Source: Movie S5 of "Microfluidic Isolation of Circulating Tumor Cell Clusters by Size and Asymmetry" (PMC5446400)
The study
The authors build a two-stage continuous-flow chip based on deterministic lateral displacement, in which a particle's path through a tilted pillar array depends on its dimensions. They test it with cultured breast cancer CTC clusters, derived from patients, spiked into healthy donor blood or buffer.

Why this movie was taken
It looks closely at small clusters in the second stage. This stage has a 30 µm ceiling and asymmetric pillars (77 × 60 µm, half "I"-shaped and half ellipsoidal) with 63 µm lateral gaps; the nominal critical diameter is about 30 µm. It is a single panel of grey-scale transmitted-light video with no fluorescent marker apparent. The paper says red blood cells look dark; the clear region is taken to be the buffer co-flow. Sample flow is usually 0.5 mL/h, but the rate here is not stated. High-speed videos used a Phantom v4.2 camera; frame rate, scale and flow direction are not given. Many frames in the file are repeats.

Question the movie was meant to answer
How do small CTC clusters orient and travel as they pass the asymmetric pillars?

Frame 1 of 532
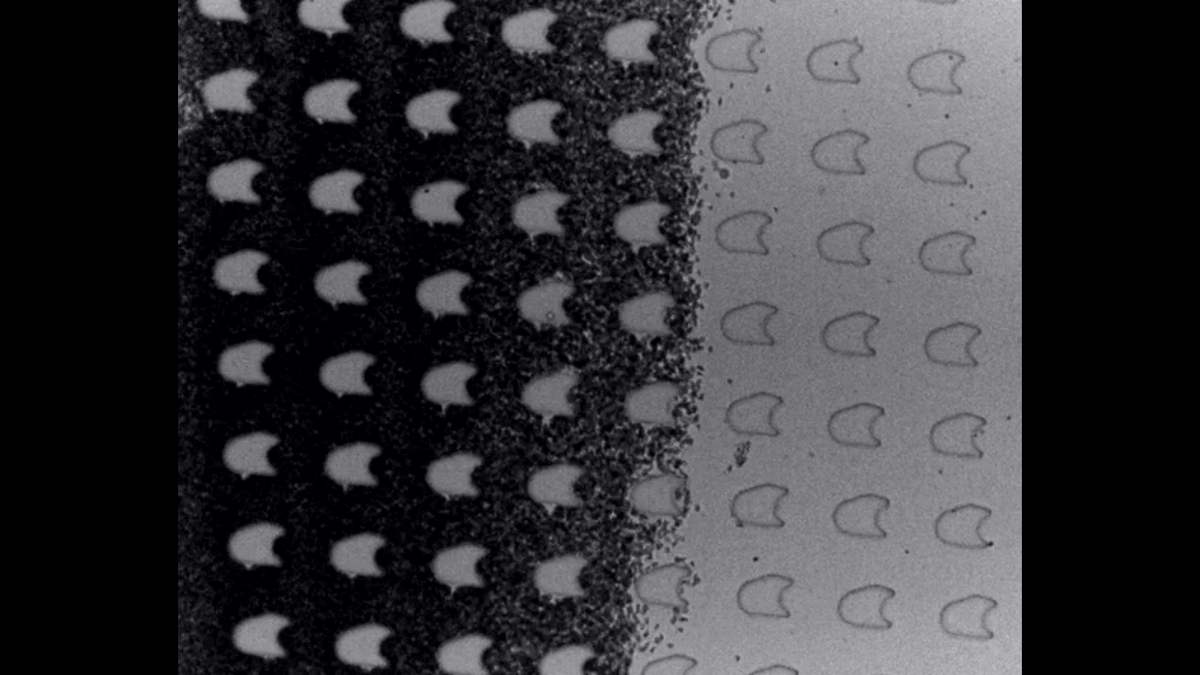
The system is a suspension of tumor cell clusters in blood, flowing beside clear buffer through a tilted pillar array. Red cells, far smaller than the roughly 30 µm critical diameter, should weave through the gaps and keep the average flow direction. A cluster whose effective width is large enough should be bumped repeatedly by pillars and follow the tilt into buffer. Cell-cell adhesion holds a cluster together, but its width depends on orientation. The 30 µm ceiling probably makes longer clusters lie flat, and the asymmetric pillars should create uneven shear that turns them: in other arrays, I-shaped posts make non-spherical particles rotate, which raises their effective size (PMC4785430). The movie asks which orientation and path small clusters actually adopt.

At this moment the red cells form a dense, light-absorbing stream that thins over about one pillar column to individually resolved cells. The sharp edge, with few cells in the buffer beyond, fits laminar co-flow with little mixing. The edge runs roughly along the pillar columns, so flow is probably along them, though one frame cannot give its direction. Just inside the buffer, a dark, granular aggregate of about 23 × 38 µm lies near a pillar. Without rounded cells to see in it, it is more likely a clump or debris than a CTC cluster, and one frame cannot show whether it is moving. Any clusters within the dense blood are hidden.

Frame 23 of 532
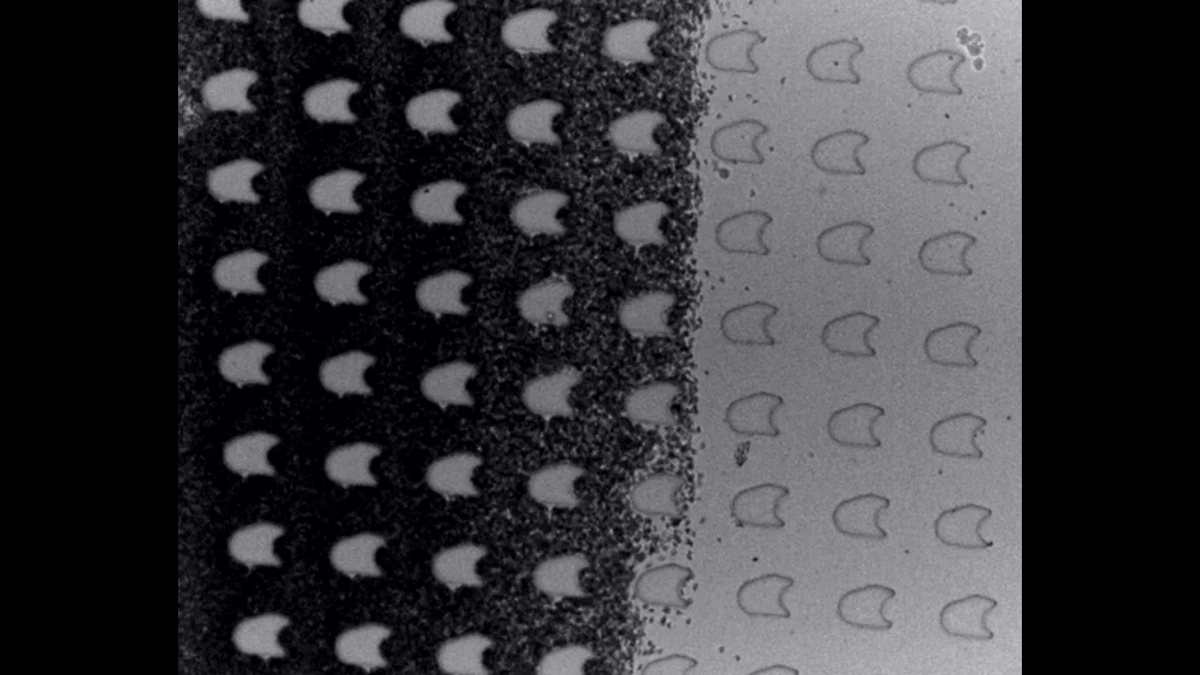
A multicellular cluster, probably a small CTC cluster, is now being carried through the buffer with its cells still attached. It enters between frames 16 and 19, several pillar columns from the blood, and by frame 23 has moved along the column to just upstream of the corner of a pillar's notched side. This sets the flow direction: along the columns, away from the side where the cluster entered. About five rounded, pale cells, each roughly 15 µm across, contrast with the small dark red cells. One cell leads the others, and the long axis lies oblique to the column, turning from about 40° to about 27° between the two positions, so the cluster may already be rotating. Its place in clear buffer fits earlier displacement, which happened out of view.

The aggregate noted in frame 1 has not moved, so it is probably a clump or debris stuck to the chip, not a travelling cluster. Red cells keep reshuffling along an almost stationary edge, consistent with steady laminar co-flow.

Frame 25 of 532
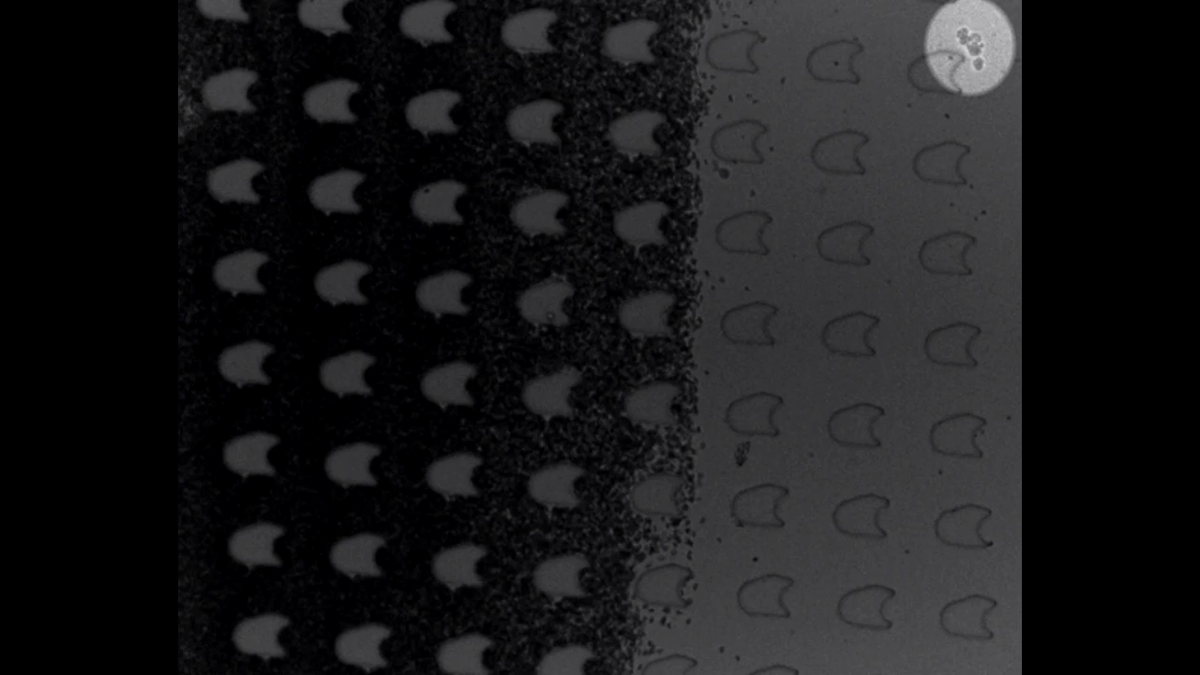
The system has not moved on: the cluster, the red cells at the blood edge and the specks in the buffer all keep the same positions, so this is a held frame and carries no information about speed or rotation. The darkening around the cluster is an added spotlight, not more light absorbed by the blood.

The spotlight shows which cells the authors are following, which strengthens the reading of this cluster as CTCs, although no marker confirms it. Its rounded cells keep distinct outlines but stay joined, suggesting that adhesion is withstanding the shear and that the cells are not strongly squeezed. Scaled to the pillars, the cluster is roughly 30–35 µm wide and 60–65 µm long, with its long axis about 30° off the flow line. Its narrow dimension is therefore close to the nominal critical diameter, so changes in orientation could probably decide whether the next pillars displace it. Even lengthwise, it should fit the 63 µm gap.

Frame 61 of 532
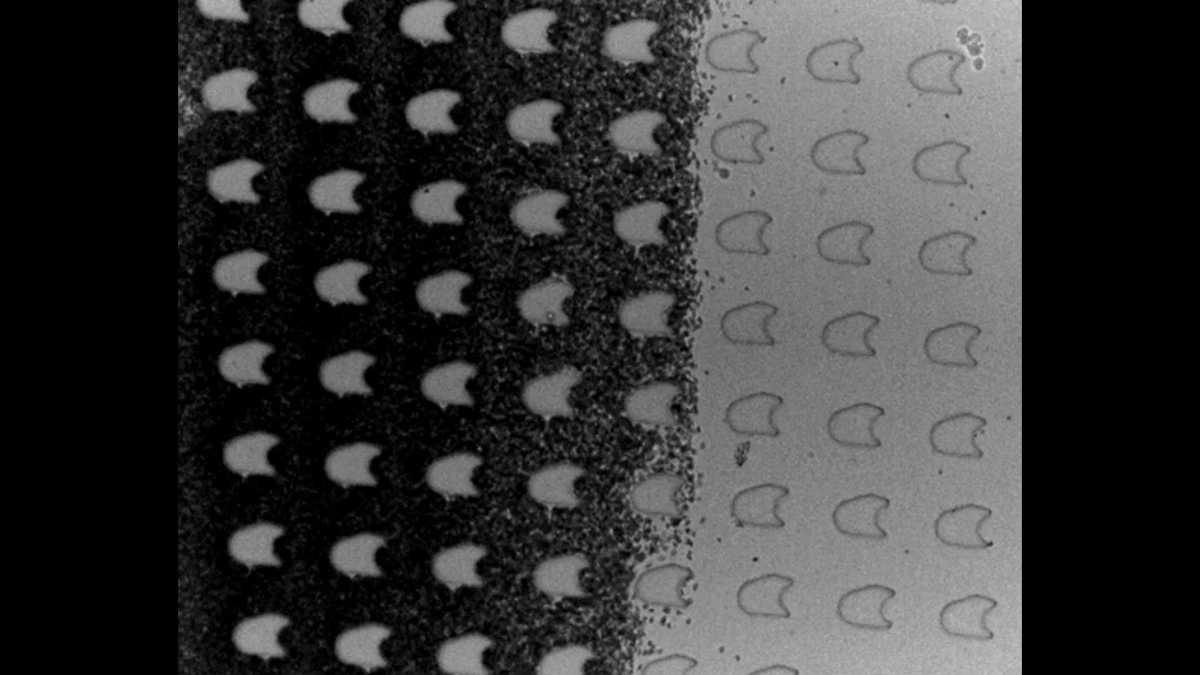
The system has not advanced: the cluster, the red cells at the blood edge and even the drifting specks hold the same positions through frame 61, so the same instant is still being shown. The standstill therefore does not mean that the cluster has stuck to the pillar or that flow has stopped, and it gives no transit time. The brightening across the blood and buffer is only the spotlight being removed, not a change in red cell density.

With the pillar visible again, the cluster lies obliquely at the upstream corner of the notched side, with its single leading cell farther from the pillar and the other cells packed together behind it, nearer the column. The lead cell appears to have fewer neighbours holding it, so uneven shear around the pillar corner could probably swing the cluster or strain that junction. Whether it rotates, is displaced or stays aligned can be judged only when motion resumes.

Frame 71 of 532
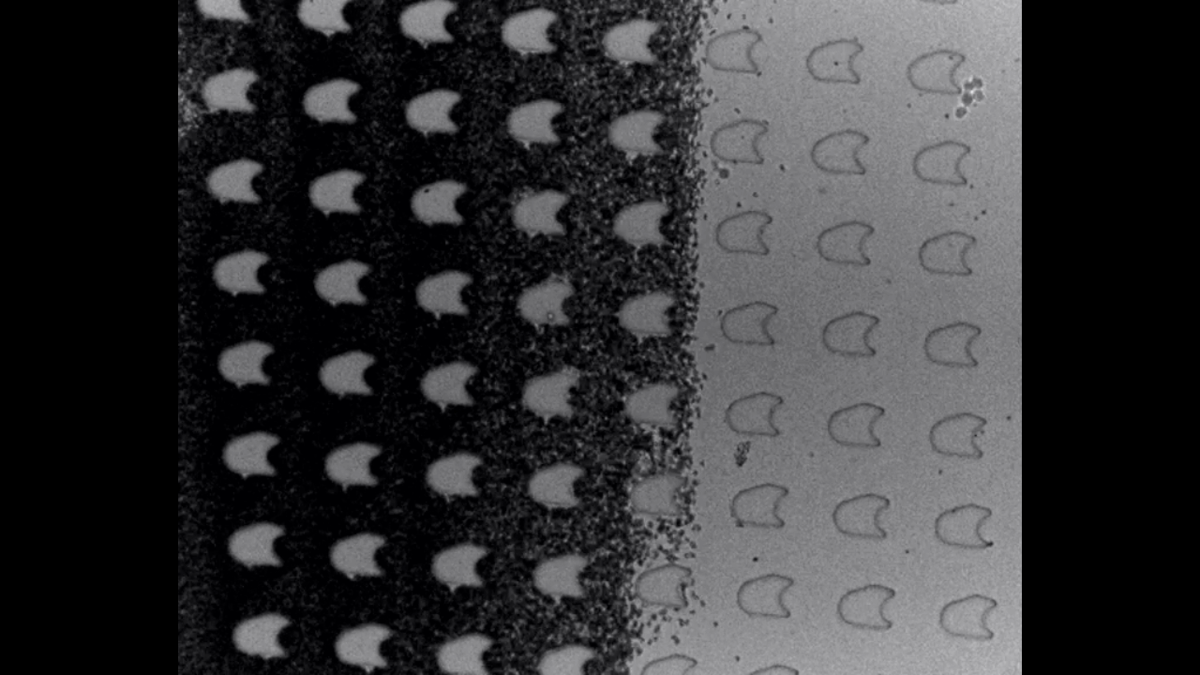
The cluster is moving again and turning as it rounds the notched end of the pillar, supporting the earlier suggestion that uneven shear could swing it. It advances about 70 µm, roughly half a pillar spacing. The leading cell first lies farther from the pillar than the cells behind it. At frame 64 the long axis lines up with the flow, and by frame 71 the leading cell points in under the notch, a turn of roughly 50° in total. The turn direction fits shear beside a wall, where cells nearest the pillar are slowed and those farther out are carried ahead. Flow bending into the space behind the pillar probably also draws in the leading cell.

All five or so cells stay joined, so their adhesion withstands this turn. The cluster's centre hardly shifts sideways over this half spacing, too short a stretch to tell whether it is being bumped along the tilted pillar column or is following the average flow; the next pillars downstream are the test.

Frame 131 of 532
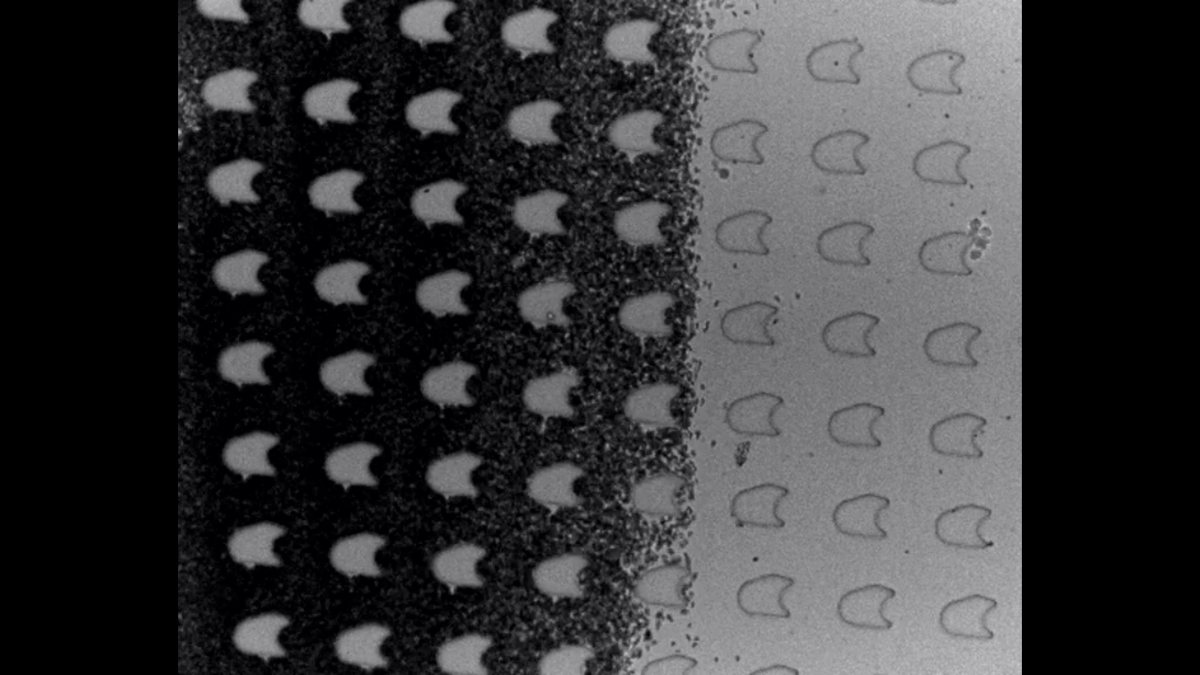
The cluster is tumbling down the array while staying on the notched side of the same pillar column. It lies lengthwise beside the second pillar (frame 91), nearly across the flow in the next gap (frame 111), and lengthwise again at the third pillar by frame 131: about a half-turn per pillar, always in the same sense, probably driven by shear at each notched end. The lone end cell that led at the first pillar trails at the second and leads again at the third, so the cells keep their neighbours and the cluster turns almost as one body.

The third pillar visibly bumps it. At the upstream corner (frames 112–130) the cluster slows to under half its earlier speed, almost stopping, and slides about 12 µm outward, while the blood shows no comparable slowing. Wall contact or close lubrication probably does this. Over the whole interval it advances about 200 µm and shifts about 11 µm away from the blood, close to the column's tilt. Most red cells do not follow that tilt: the blood edge drifts slightly the other way downstream and cuts across a pillar column. That contrast supports size-dependent bumping, although two pillars are a short test. Turning across the flow may increase the cluster's effective width and help keep it there.

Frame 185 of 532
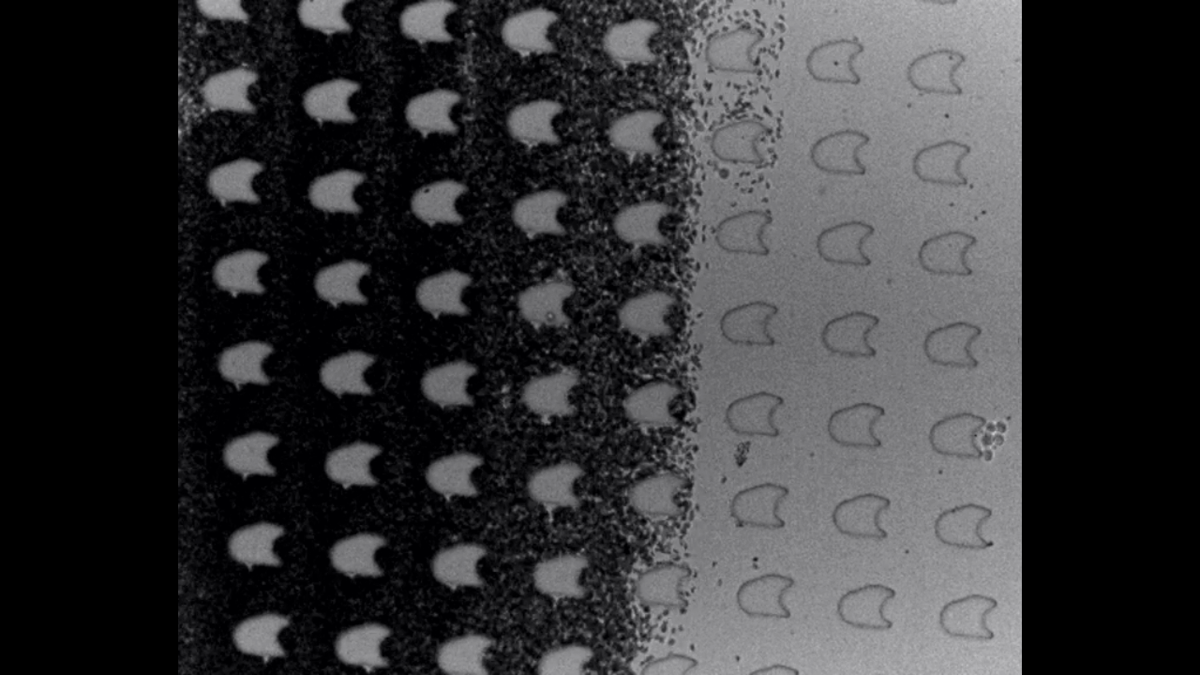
The cluster keeps tumbling in its tilted lane, extending the bumping test from two pillars to about four. It travels roughly 275 µm, from the third to the fifth pillar, and moves about 19 µm farther from the blood, again close to the column's tilt. It sweeps lengthwise past the fourth pillar without slowing (frame 158) and lies nearly across the flow in the next gap (frame 167). At the fifth corner it slows to about half and slides some 10 µm outward while turning back toward the flow. The lone end cell trails at the fourth pillar and leads again at the fifth. The five or so cells otherwise keep the same neighbours, so the cluster turns almost rigidly, with that end cell folding in and reaching out a little.

Meanwhile, red cells spill one lane into the buffer upstream, passing around the first buffer pillars from about frame 149 and spreading downstream, so the blood edge is no longer steady. This lane-wide advance probably reflects a small change in blood–buffer flow balance: diffusion would be slower and would blur the whole edge. The cluster stays well clear of these cells. A faint, pale ribbon also enters a deeper lane of the blood by about frame 160; it could be loose pale cells or a strip poor in red cells.

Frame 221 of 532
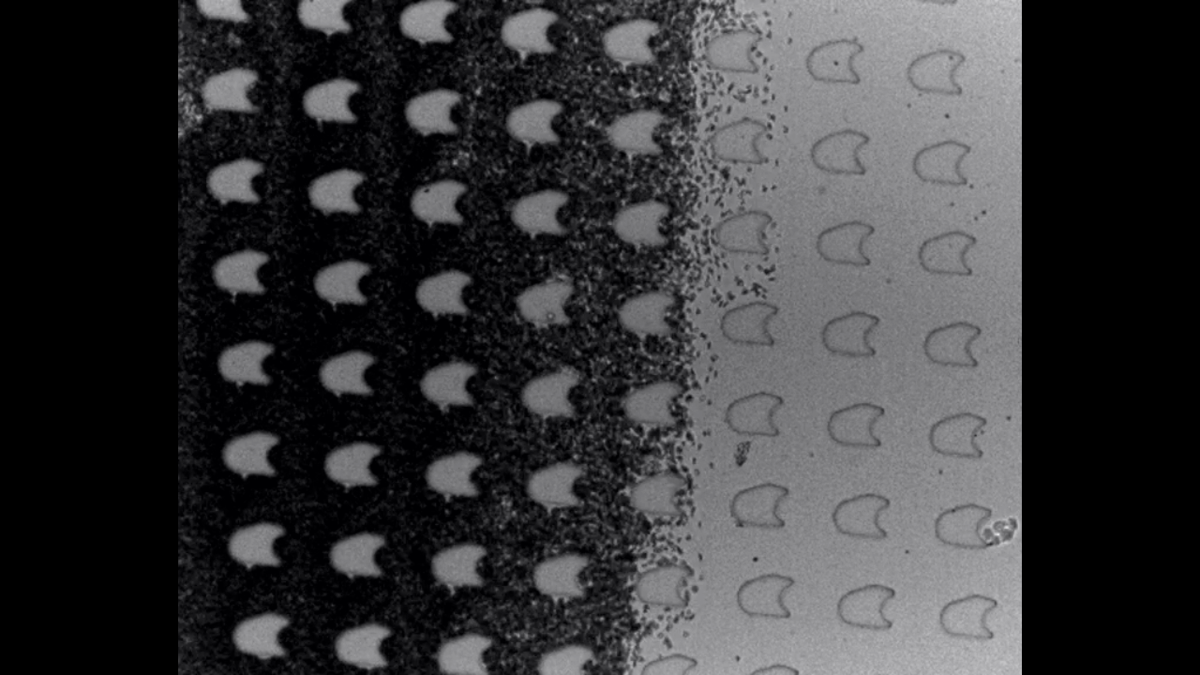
The sixth pillar visibly bumps the cluster, as the third did, adding to the evidence for size-dependent displacement. Leaving the fifth notch, the cluster lies nearly across the flow (frame 191), then drifts about 10 µm back toward the blood in the gap, probably following streamlines that bend behind the pillar. At the next pillar's upstream corner it slows to roughly a third of its speed (frames 203–215) and slides about 20 µm outward while turning lengthwise. It then speeds up and swings across the notch by frame 221. Contact or close lubrication with the wall probably holds its centre too far out to follow the flow inward around the pillar. All five or so cells stay joined, so adhesion withstands this encounter too.

The red cell spill moves about one pillar farther downstream, passing both sides of the buffer pillars, and keeps advancing while the cluster slows; red cells within the blood also keep their pace. This favours carriage by the flow over diffusion and makes a general flow pause unlikely.

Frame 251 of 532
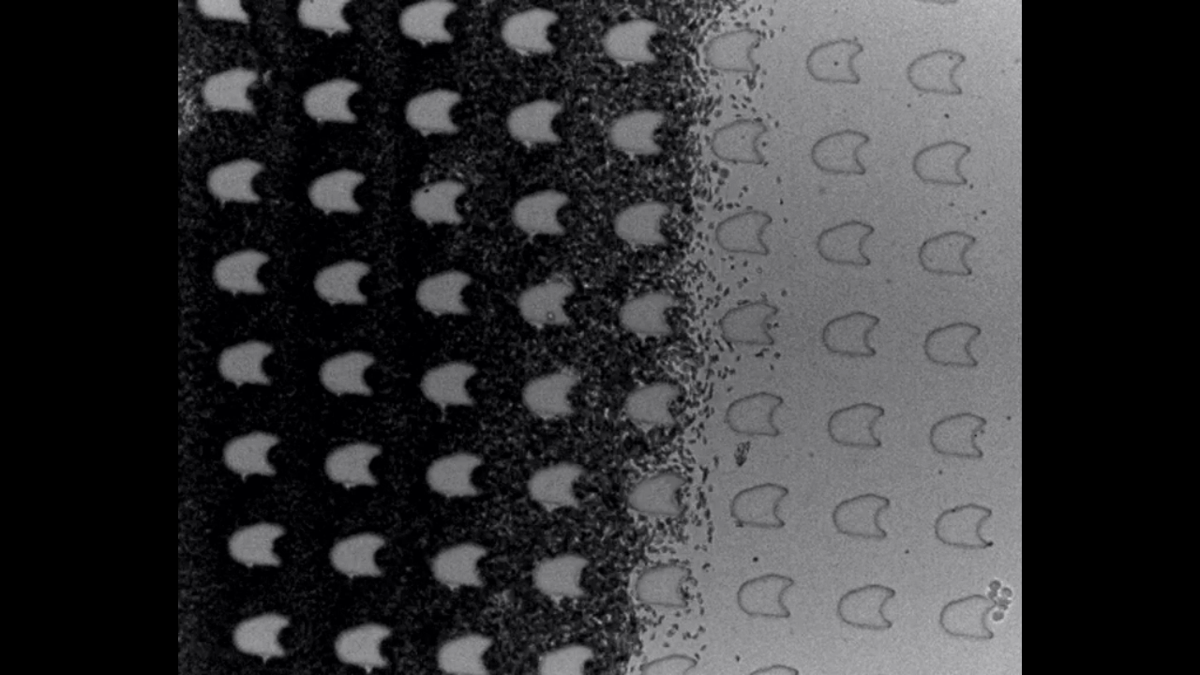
The seventh pillar now catches the cluster, repeating the bump seen at the sixth. Leaving the sixth notch, the cluster swings from nearly across the flow to about 30° off it by frame 236. Meanwhile its centre drifts 10-15 µm back toward the blood, as expected if flow bending behind the pillar carries it inward. At the next upstream corner it slows to a third or less of its speed in the gap (frames 241–251) and slides about 10 µm outward, its leading cell just reaching the notch. All five or so cells stay joined in the same arrangement, the lone end cell leading again.

The cluster is still oblique when the corner catches it, spanning about 45–50 µm across the flow against 35–40 µm at its narrowest, and it turns lengthwise only while it is held there. This bump therefore does not show that the narrow dimension alone, near the critical diameter, is enough; the tilt probably adds to the effective width.

Red cells keep moving while the cluster slows, so the delay is local, probably from wall contact or close lubrication. Their spill reaches about one pillar farther downstream.

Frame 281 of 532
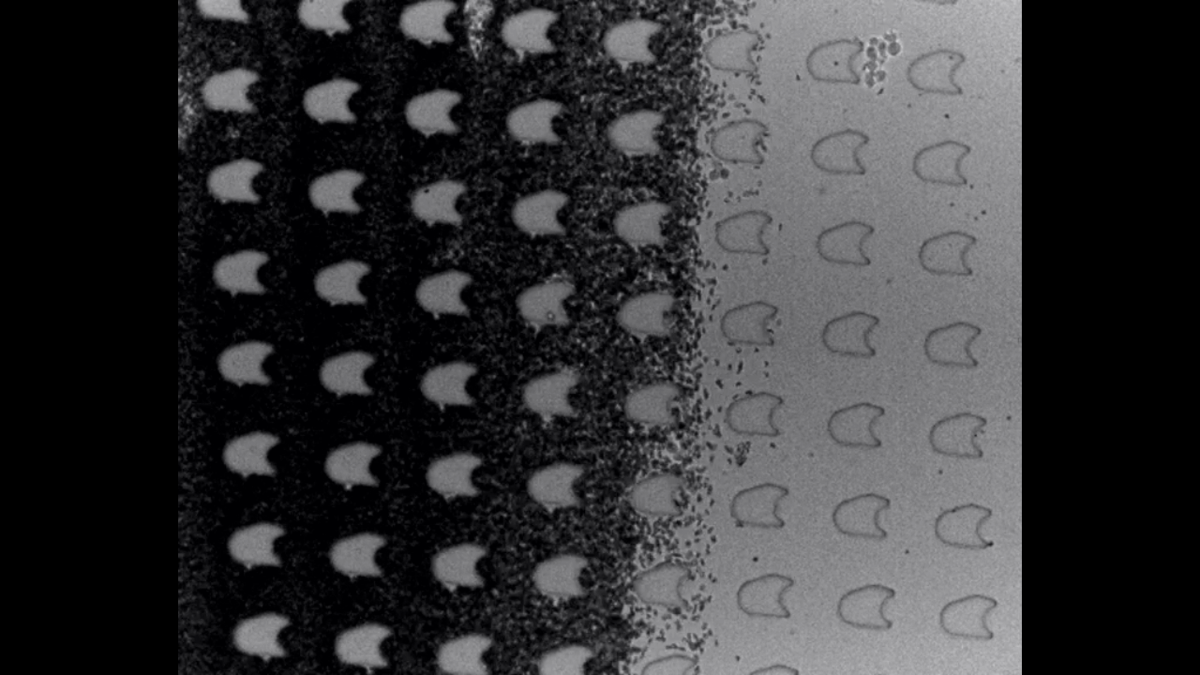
The first cluster completes its seventh notch as it did the earlier ones, with all five or so cells still joined. It swings nearly across the flow (frame 266), turns lengthwise below the notch (frame 271), and leaves by frame 281. Repetition at successive pillars makes shear from the pillar shape a better explanation than chance tumbling.

A second, larger cluster enters by frame 271, one lane nearer the blood. Its nine or so rounded cells span roughly 50 × 80 µm, mostly lengthwise beside a notch at frame 281. Even its narrow dimension exceeds the nominal critical diameter, so it should be bumped more securely. Its length exceeds the 63 µm gap, so orientation or cell rearrangement may matter for its passage.

A pale, granular patch also enters within the dense blood by about frame 262. It may be another cluster excluding red cells. The red cell spill persists upstream, sparser than at its height around frame 196, and now thickens the blood edge downstream too, so the shift in flow balance has not yet ended.

